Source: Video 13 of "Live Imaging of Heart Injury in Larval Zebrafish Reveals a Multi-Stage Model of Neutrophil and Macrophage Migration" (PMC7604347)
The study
The authors injure living, anaesthetised zebrafish larvae at 3 days post fertilization, either by laser at the heart or by cutting the tail fin with a scalpel, and film innate immune cells in the two injury models.

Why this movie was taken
It is part of the work on cells that carry both fluorescent reporters, for which the tail cut was used. The larva is Tg(mpx:GFP;mpeg1:mCherry): mpx:GFP (green) is a neutrophil reporter and mpeg1:mCherry (magenta) is generally used as a macrophage reporter; overlap looks whitish. Labels in the first frame point to one example each of a macrophage, a neutrophil and a "co-positive" cell, and a line at the bottom marks the wound edge. Single panel; light sheet 3D stacks shown as maximum intensity projections, so cells at different depths can appear to overlap. The printed clock runs from 60 to 119 min post injury (mpi); the methods give 1 min between scans. Some frames are repeats. No scale bar is visible in the frames shown.

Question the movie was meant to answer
How do cells with each reporter combination behave relative to the wound, and does a cell's reporter combination stay the same or change over time?

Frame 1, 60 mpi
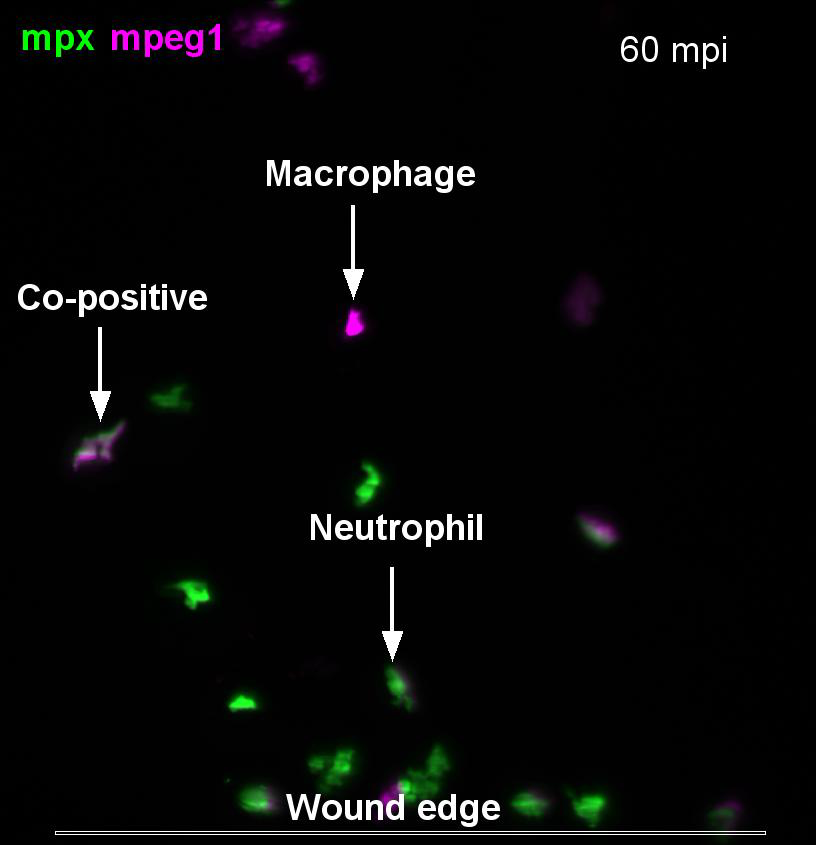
The cut tail fin is an hour into its acute inflammatory response, with neutrophils already gathered at the wound while most cells carrying only mpeg1:mCherry remain deeper in the tissue. In larval zebrafish generally, damaged cells and the wound epithelium release cues such as hydrogen peroxide, nucleotides and chemokines. Neutrophils crawl toward these rapidly through the tissue, and macrophages usually accumulate more slowly, clearing debris and spent neutrophils.

Here several mpx:GFP cells crowd the cut edge and others lie behind them, some with irregular or drawn-out shapes that suggest crawling, although one frame cannot show direction. The indicated macrophage is compact and well back from the wound, and the indicated co-positive cell is branched and also distant. A second cell with both signals lies farther along the fin, and a few cells at the edge have mCherry beside or over GFP.

The experiment asks whether double-reporter cells behave like either class and whether their identity is stable. A double signal could mean that both promoters have been active, that a macrophage has engulfed GFP-bearing neutrophil material, or that two cells overlap in projection. Even the indicated neutrophil has a faint mCherry fringe, so only signals that travel together will be convincing. Both proteins probably outlast this hour, so fading need not mean a promoter has switched off.

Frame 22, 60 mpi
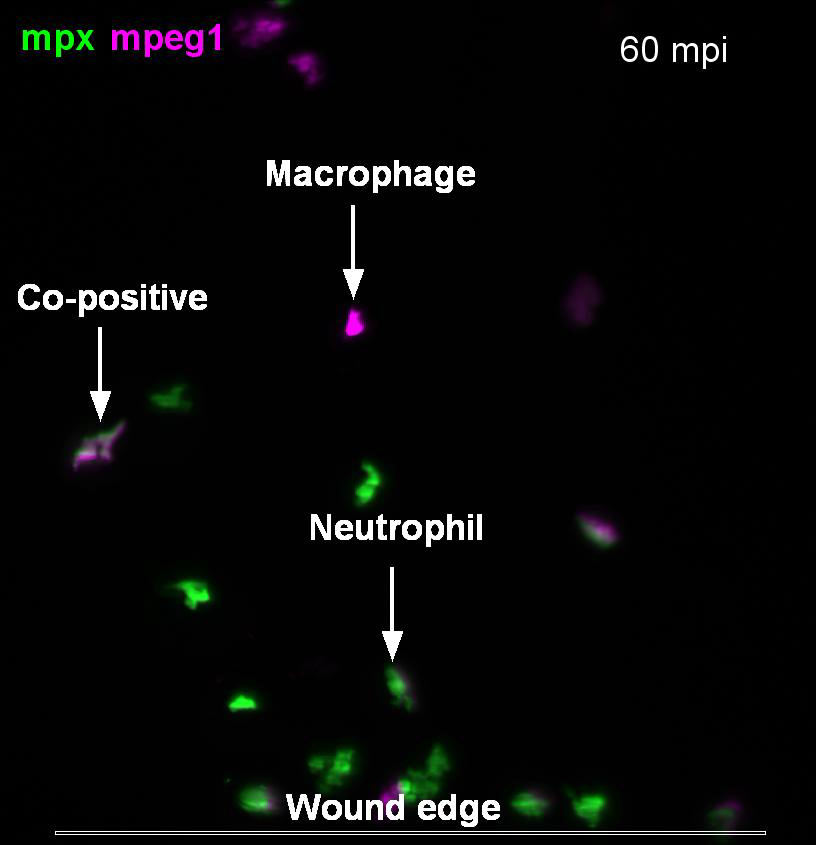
The leukocytes have not moved or changed shape between these views: the clock still reads 60 mpi and every cell keeps its outline and both its signals, so this is the same time point held for labelling. It says nothing about whether the cells are paused, since neutrophils in larval fins generally shift noticeably within a minute or two.

The held view does sharpen one point about the indicated co-positive cell. Its GFP and mCherry both extend through the same branched body and into the same process, rather than GFP sitting as a rounded inclusion inside an mCherry-filled cell. That pattern fits both reporters filling one cytoplasm better than a recently engulfed neutrophil, although a projection cannot exclude two closely apposed cells. The slight offset between the signals is a misalignment of the two channels, since its size and direction depend on where a cell lies in the field; once it is allowed for, the two signals nearly coincide.

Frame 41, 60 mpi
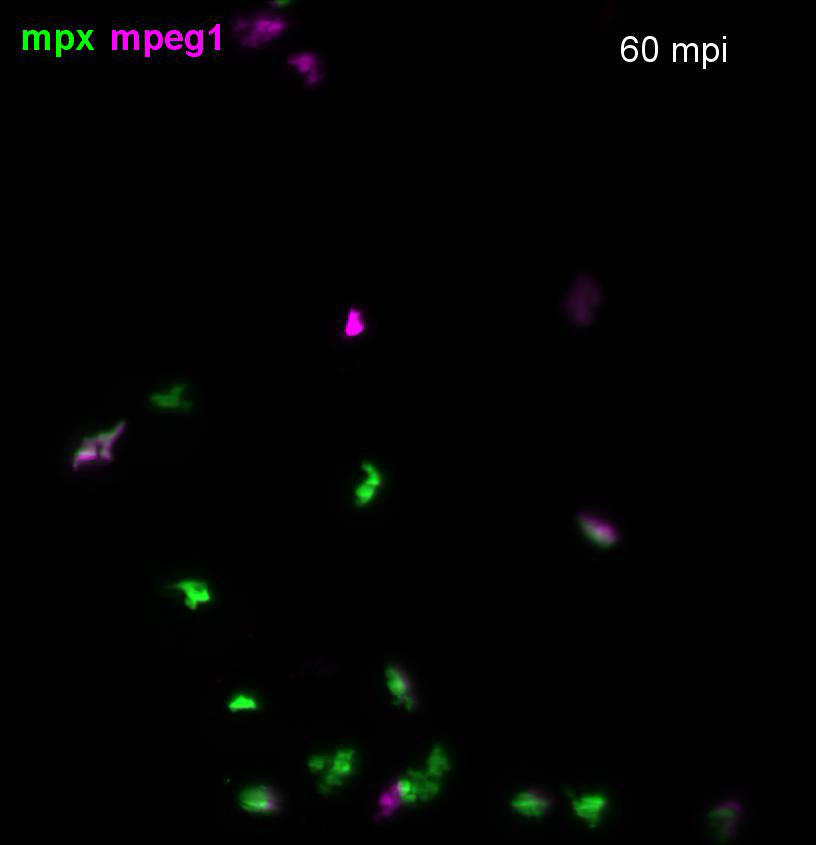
The leukocytes are still at the 60 mpi time point, with no change in position, shape or reporter signal, so this interval adds nothing on migration or on whether reporter identity is stable.

With the wound edge now unobscured, a cell with strong mpeg1:mCherry can be seen pressed against a cluster of mpx:GFP cells. At least one probable macrophage has therefore already reached the wound. The small pale overlap where they meet disappears once the channel misalignment is allowed for, so the cells abut and nothing here shows uptake.

Several GFP cells near the edge, including the indicated neutrophil, carry weak mCherry that looks like a fringe on one side. It is a displaced copy of the whole cell outline, so these fringed cells are weakly double-labelled throughout and do not lie against a neighbouring macrophage. The indicated neutrophil has about 0.4 units of mCherry per unit of GFP, against about 1.4 in the indicated co-positive cell and a floor of about 0.1 in GFP-only cells. The brightest GFP cells farther back sit at that floor, so bleed-through of GFP is an unlikely cause.

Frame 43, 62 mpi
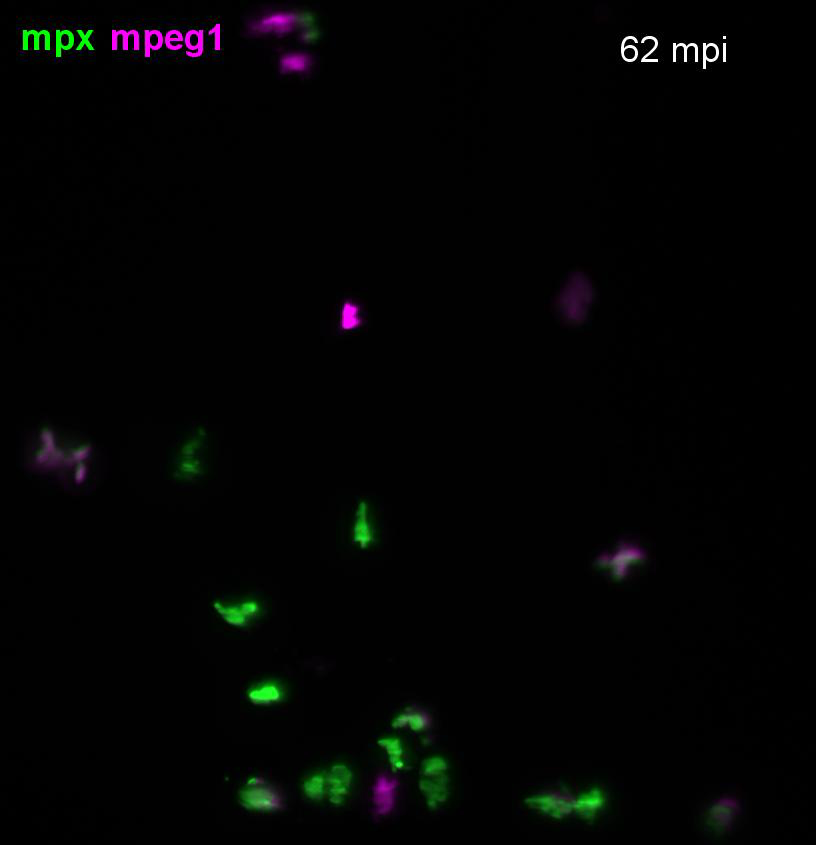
The neutrophils are actively crawling, while the mpeg1-only cells barely relocate. Behind the wound, GFP-only cells advance or veer sideways, changing shape each minute as they extend and retract protrusions, probably by actin-driven amoeboid migration.

Both well-separated co-positive cells also move quickly, but in different directions: one advances toward the wound, while the indicated cell shifts mainly sideways and splays into two arms. GFP and mCherry travel and reshape together in each, strengthening the case for one cell carrying both reporters. Their speed resembles that of the neutrophils here, though two minutes cannot define a class.

At the wound, the GFP cluster separates into two cells, and one pulls clear of the mCherry cell, which stays put, so they had only been in contact. The indicated neutrophil approaches this group and keeps its weak mCherry as it moves and changes shape, as expected if both reporters fill one cell.

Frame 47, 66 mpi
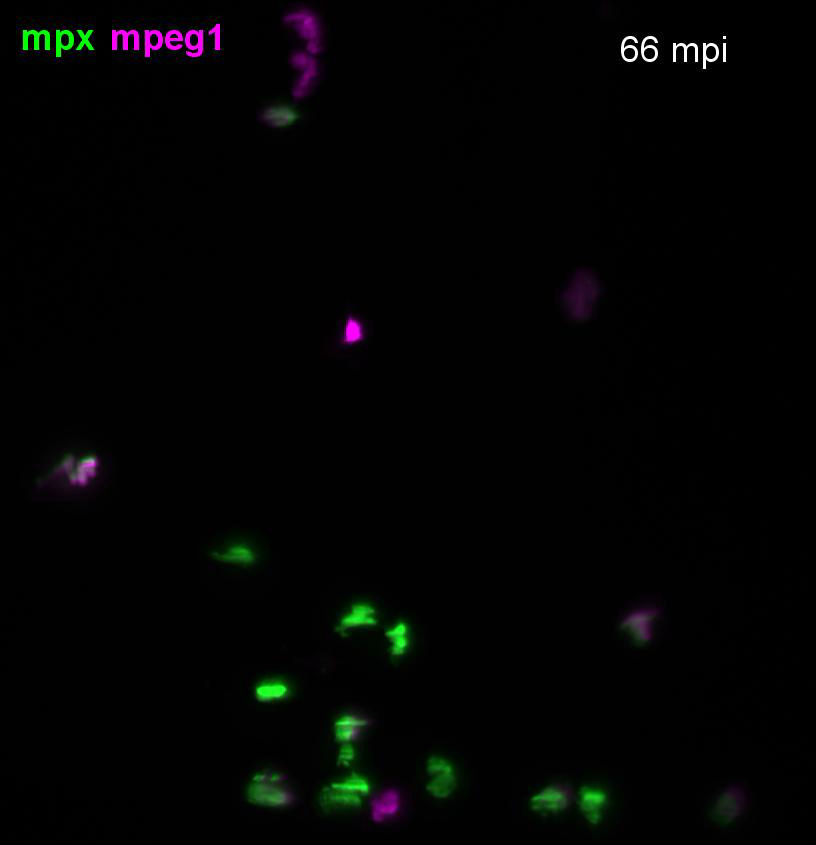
The neutrophils keep homing on the wound, but each takes its own path. Behind the edge, one GFP-only cell advances steadily toward the wound. Another descends toward it while a third turns along the fin, and these two end up close together. A brightly labelled neighbour alternates between rounded and elongated with almost no net travel, so local conditions or adhesion probably matter as well as wound cues.

A further co-positive cell emerges from beside the distant mpeg1 cells. Its GFP lay against them earlier; now it travels woundward as one compact body carrying both signals, so it is probably a double-reporter cell that had been hidden by overlap. The co-positive cell farther along the fin also advances, whereas the indicated one mainly folds in its arms and reshapes, with little net travel.

At the edge, GFP cells crowd together beside the almost stationary mpeg1 cell. The GFP cell with the weak mCherry fringe moves sideways and keeps it, favouring an intrinsic signal. No cell clearly changes reporter combination.

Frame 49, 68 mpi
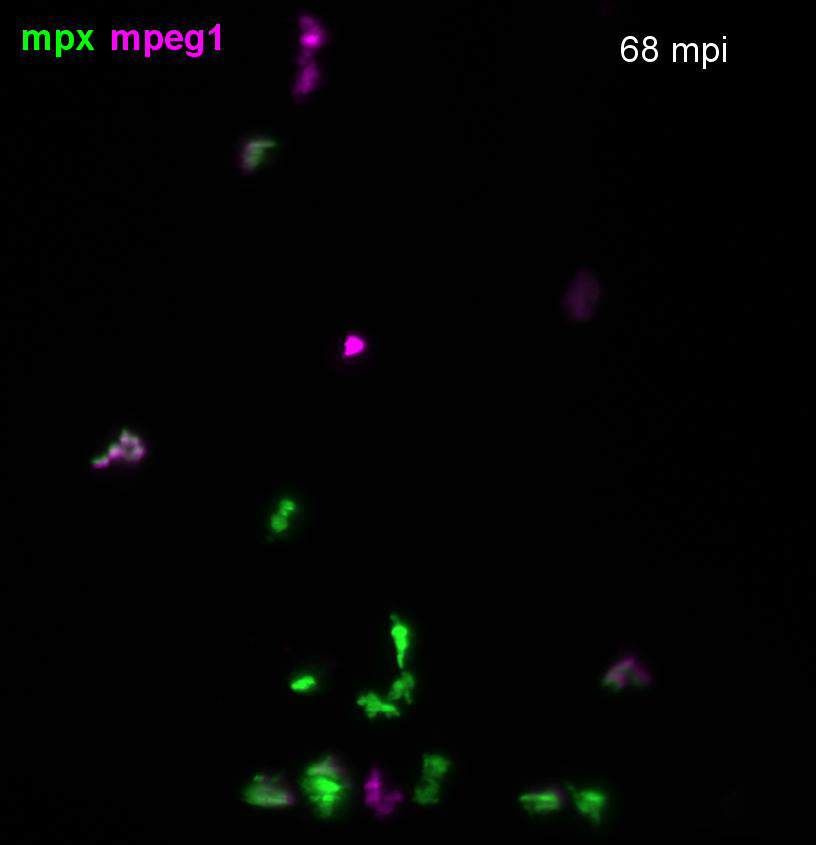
The neutrophils are still feeding into the wound, and the double-reporter cells now outpace the mpeg1-only cells. One GFP-only cell stretches woundward into a long, lobed body, as if squeezing through tissue. Another elongates behind it, while the weak-mCherry GFP cell drops into the edge cluster with its fringe intact. Cues do not steer every cell equally: a GFP-only cell farther back moves sideways and slightly away from the wound, and the bright, previously stationary neighbour begins shifting along the fin.

Two co-positive cells advance toward the wound, while the indicated one leaves its pause and crosses sideways with a trailing process. Both signals move together in all three. The compact mpeg1-only cell creeps steadily woundward at roughly a third of their speed, and the mpeg1 cell at the edge only extends an arm.

A dim double-signal cell at the wound edge nearly vanishes within a minute. Losing both signals together that fast cannot be promoter switching; it probably left the imaged volume, though lysis is possible.

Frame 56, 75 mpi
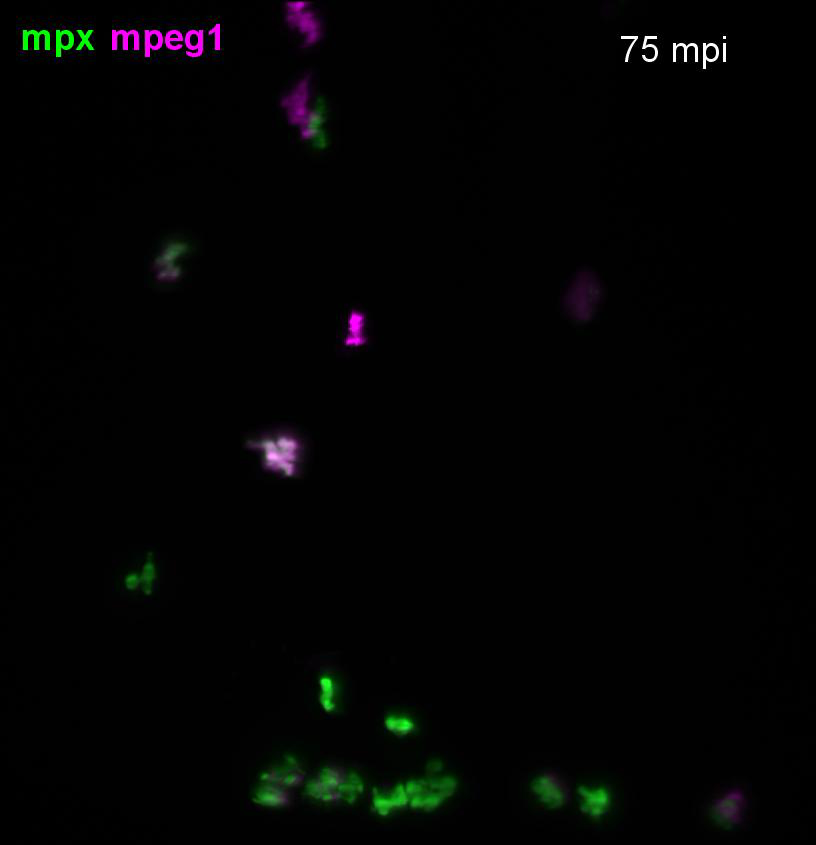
Both neutrophils and double-reporter cells are still being recruited, and a co-positive cell now reaches the wound. The one farther along the fin arrives by about 72 mpi and then stalls at the edge with both signals intact, so arrival changes its motility, not its reporters. The other two keep crawling: one heads woundward at a slant, while the indicated cell speeds up after a slow start and crosses sideways. A GFP-only cell passes it the other way, then turns woundward, with no exchange of label visible.

Near the wound, one GFP cell joins the edge group; another stops just short and rounds up. Farther back, a GFP cell appears and slides past the distant mpeg1 cells, its brief pale overlap probably contact or stacking. The compact mpeg1 cell drifts back, undoing its earlier woundward creep.

The mpeg1 cell at the edge comes apart. It spreads into thin lobes by 71 mpi; at 72 mpi its lobes dim while a bright mCherry spot appears inside a ring of GFP in the weakly labelled neighbour, and more than 90% of the mCherry is gone one minute later. That is far too fast for promoter shutdown. Breaking up among GFP cells makes death plausible, perhaps with a fragment briefly held by a neighbour, though the cell could have left the imaged volume.

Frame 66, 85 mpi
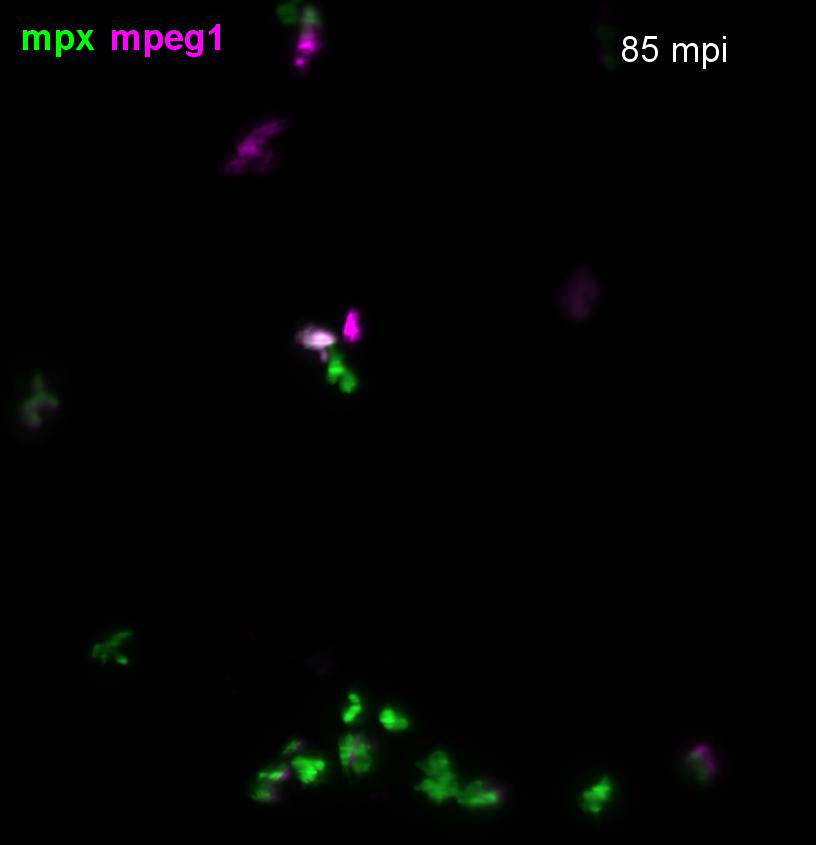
Co-positive cells have now begun moving away from the wound as well as toward it. The bright one in mid-fin, which is the indicated cell, turns back and speeds up after 80 mpi, trailing a thin process on its wound side like a neutrophil's retracting rear. The co-positive cell that had stalled at the edge also begins to withdraw after 82 mpi. These could be early reverse migration or just local patrolling. The dimmer co-positive cell still slants woundward.

The GFP-only cell beside the distant mpeg1 cells leaves without visible mCherry, supporting contact or stacking, and crawls woundward. It meets the bright co-positive cell around 83 mpi, and by 85 mpi they have swapped places, each keeping its own reporters, so the contact transferred no visible label.

The compact mpeg1 cell hardly moves, while a distant one stretches and shifts modestly. At the wound, GFP cells keep changing shape and regrouping, so arrival does not immobilise them all; from about 81 mpi one fringed cell stretches a long process outward while its base stays at the edge.

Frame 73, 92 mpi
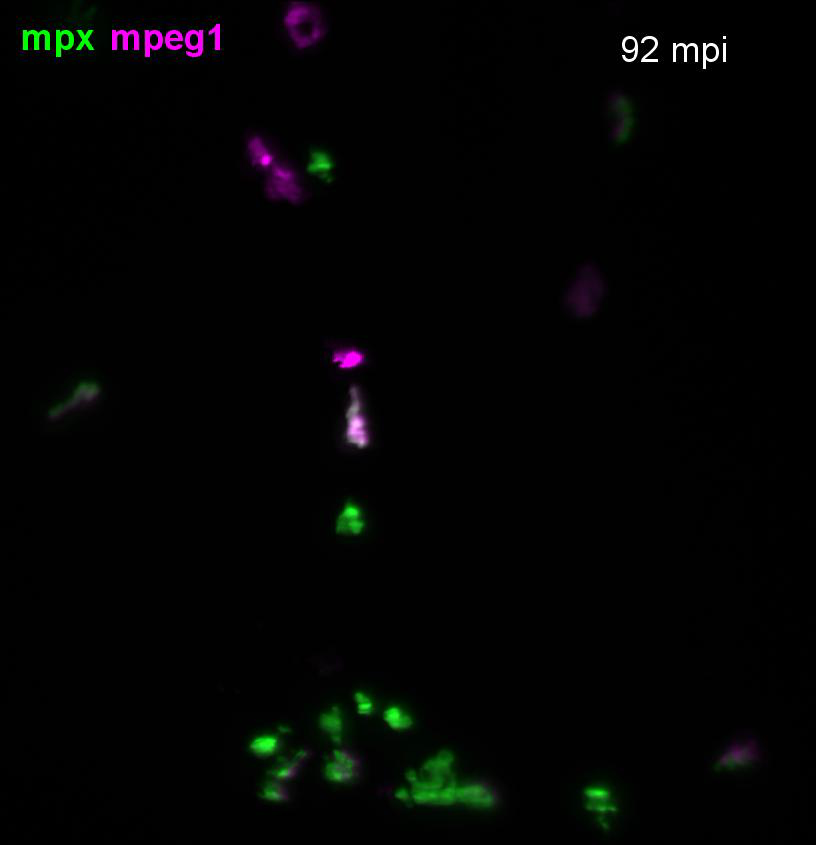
The bright co-positive cell reverses course, so its retreat now looks more like local patrolling than the early reverse migration I suggested. It keeps edging away until about 87 mpi, swings sideways, then crosses the compact mpeg1-only cell around 90 mpi and crawls woundward, stretched along its path. Both cells leave the encounter with their own reporters, so the overlap was contact or stacking, not uptake. The edge co-positive cell withdraws farther, to roughly three cell lengths from its resting place by 88 mpi, then moves along the fin and comes about halfway back by 92 mpi, both signals intact; it too is roaming rather than leaving.

Neutrophil recruitment continues. The GFP-only cell ahead moves woundward, slowing after 88 mpi, and another joins the wound group by about 90 mpi. A third emerges from the distant mpeg1 overlap without visible mCherry, leaving an mpeg1-only cell behind. The fringed cell at the edge stretches farthest outward near 89 mpi, then starts to draw back.

Co-positive motility also varies: the dim cell mostly draws in its branches and shifts sideways, while another faint GFP cell with an mCherry fringe advances from deeper tissue. The compact mpeg1 cell creeps only slightly woundward. No cell clearly switches reporters.

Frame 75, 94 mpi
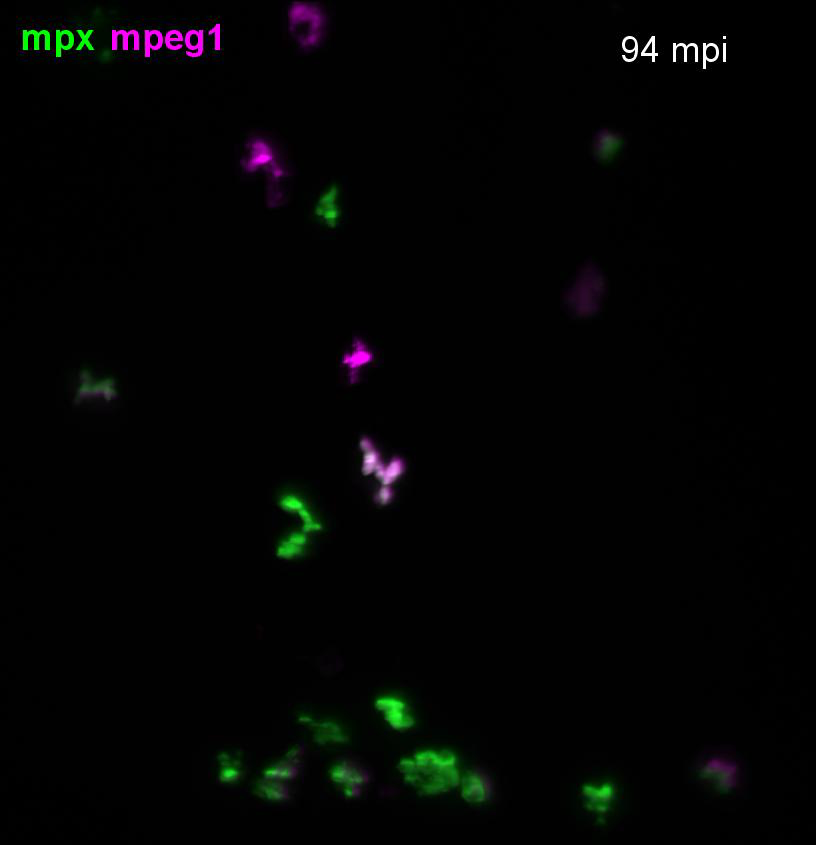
The bright double-reporter cell keeps homing on the wound while the GFP-only cell ahead of it turns aside, so the two nearly draw level, again showing that wound cues bias these cells rather than fix their path. The co-positive cell rounds up at 93 mpi, then splays into three lobes, all carrying both reporters. The GFP-only cell stretches parallel to the wound and bends into two lobes joined by a thin bridge, probably from competing protrusions or squeezing around an obstacle.

Recruitment from deeper tissue continues: the GFP-only cell that emerged from the mpeg1 overlap still shows no mCherry as it moves woundward, and the faint GFP cell advances with its fringe. The dim co-positive cell draws in its process and shifts sideways, while the one at the edge drifts toward the neutrophils.

At the wound, two GFP cells come together while a fringed one separates from the large cluster, so this group remains dynamic. The compact mpeg1 cell mainly extends short processes. No reporter combination changes.

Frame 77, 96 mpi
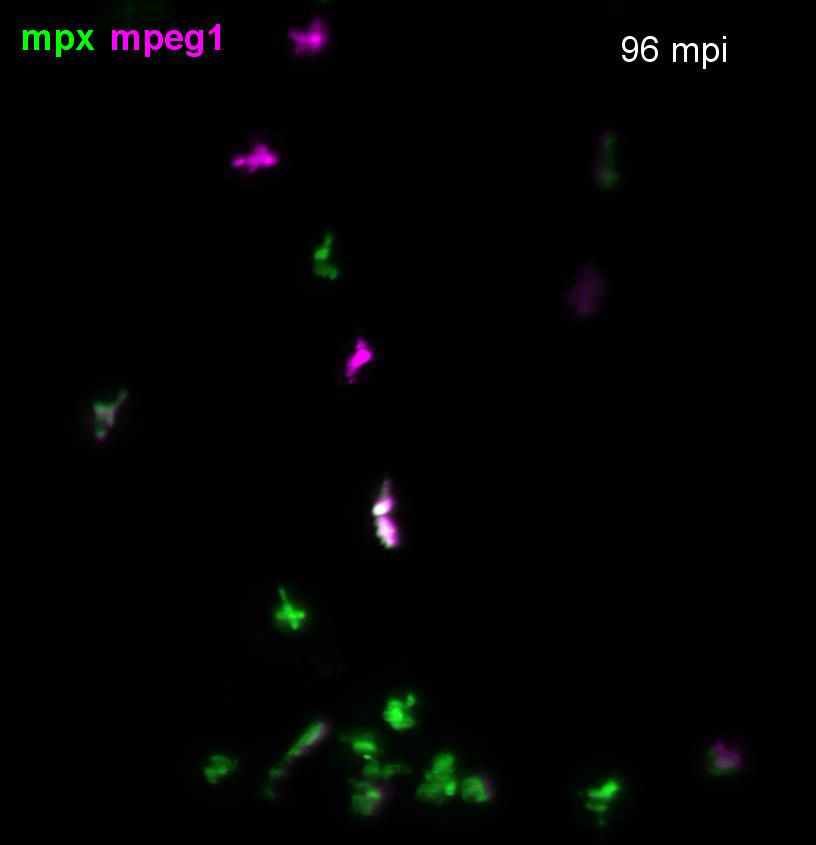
The GFP-only neutrophil ahead of the bright co-positive cell resumes homing, so its sideways turn was only a brief detour. It draws its bent lobes into one body and runs woundward with a thin process trailing behind, probably a retracting rear, covering about twice the co-positive cell's distance. The co-positive cell also repolarises: its three lobes collapse into a compact body by 95 mpi, then stretch along its path with a tapering tail carrying both reporters. Another GFP-only neutrophil follows from deeper tissue, and the dim co-positive cell now turns woundward too.

At the edge, a fringed GFP cell stretches again into a spindle and shifts its bulk away from the wound, leaving a thin tail on the wound side. It made the same excursion around 89 mpi and drew back, so local shuttling fits better than reverse migration. A GFP-only cell moves sideways to join its neighbours.

The mpeg1-only cells mostly remodel in place. The most distant one's ring opens into a crescent and then collapses, suggesting curved arms around a gap more than a sealed vacuole. No cell clearly switches reporters.

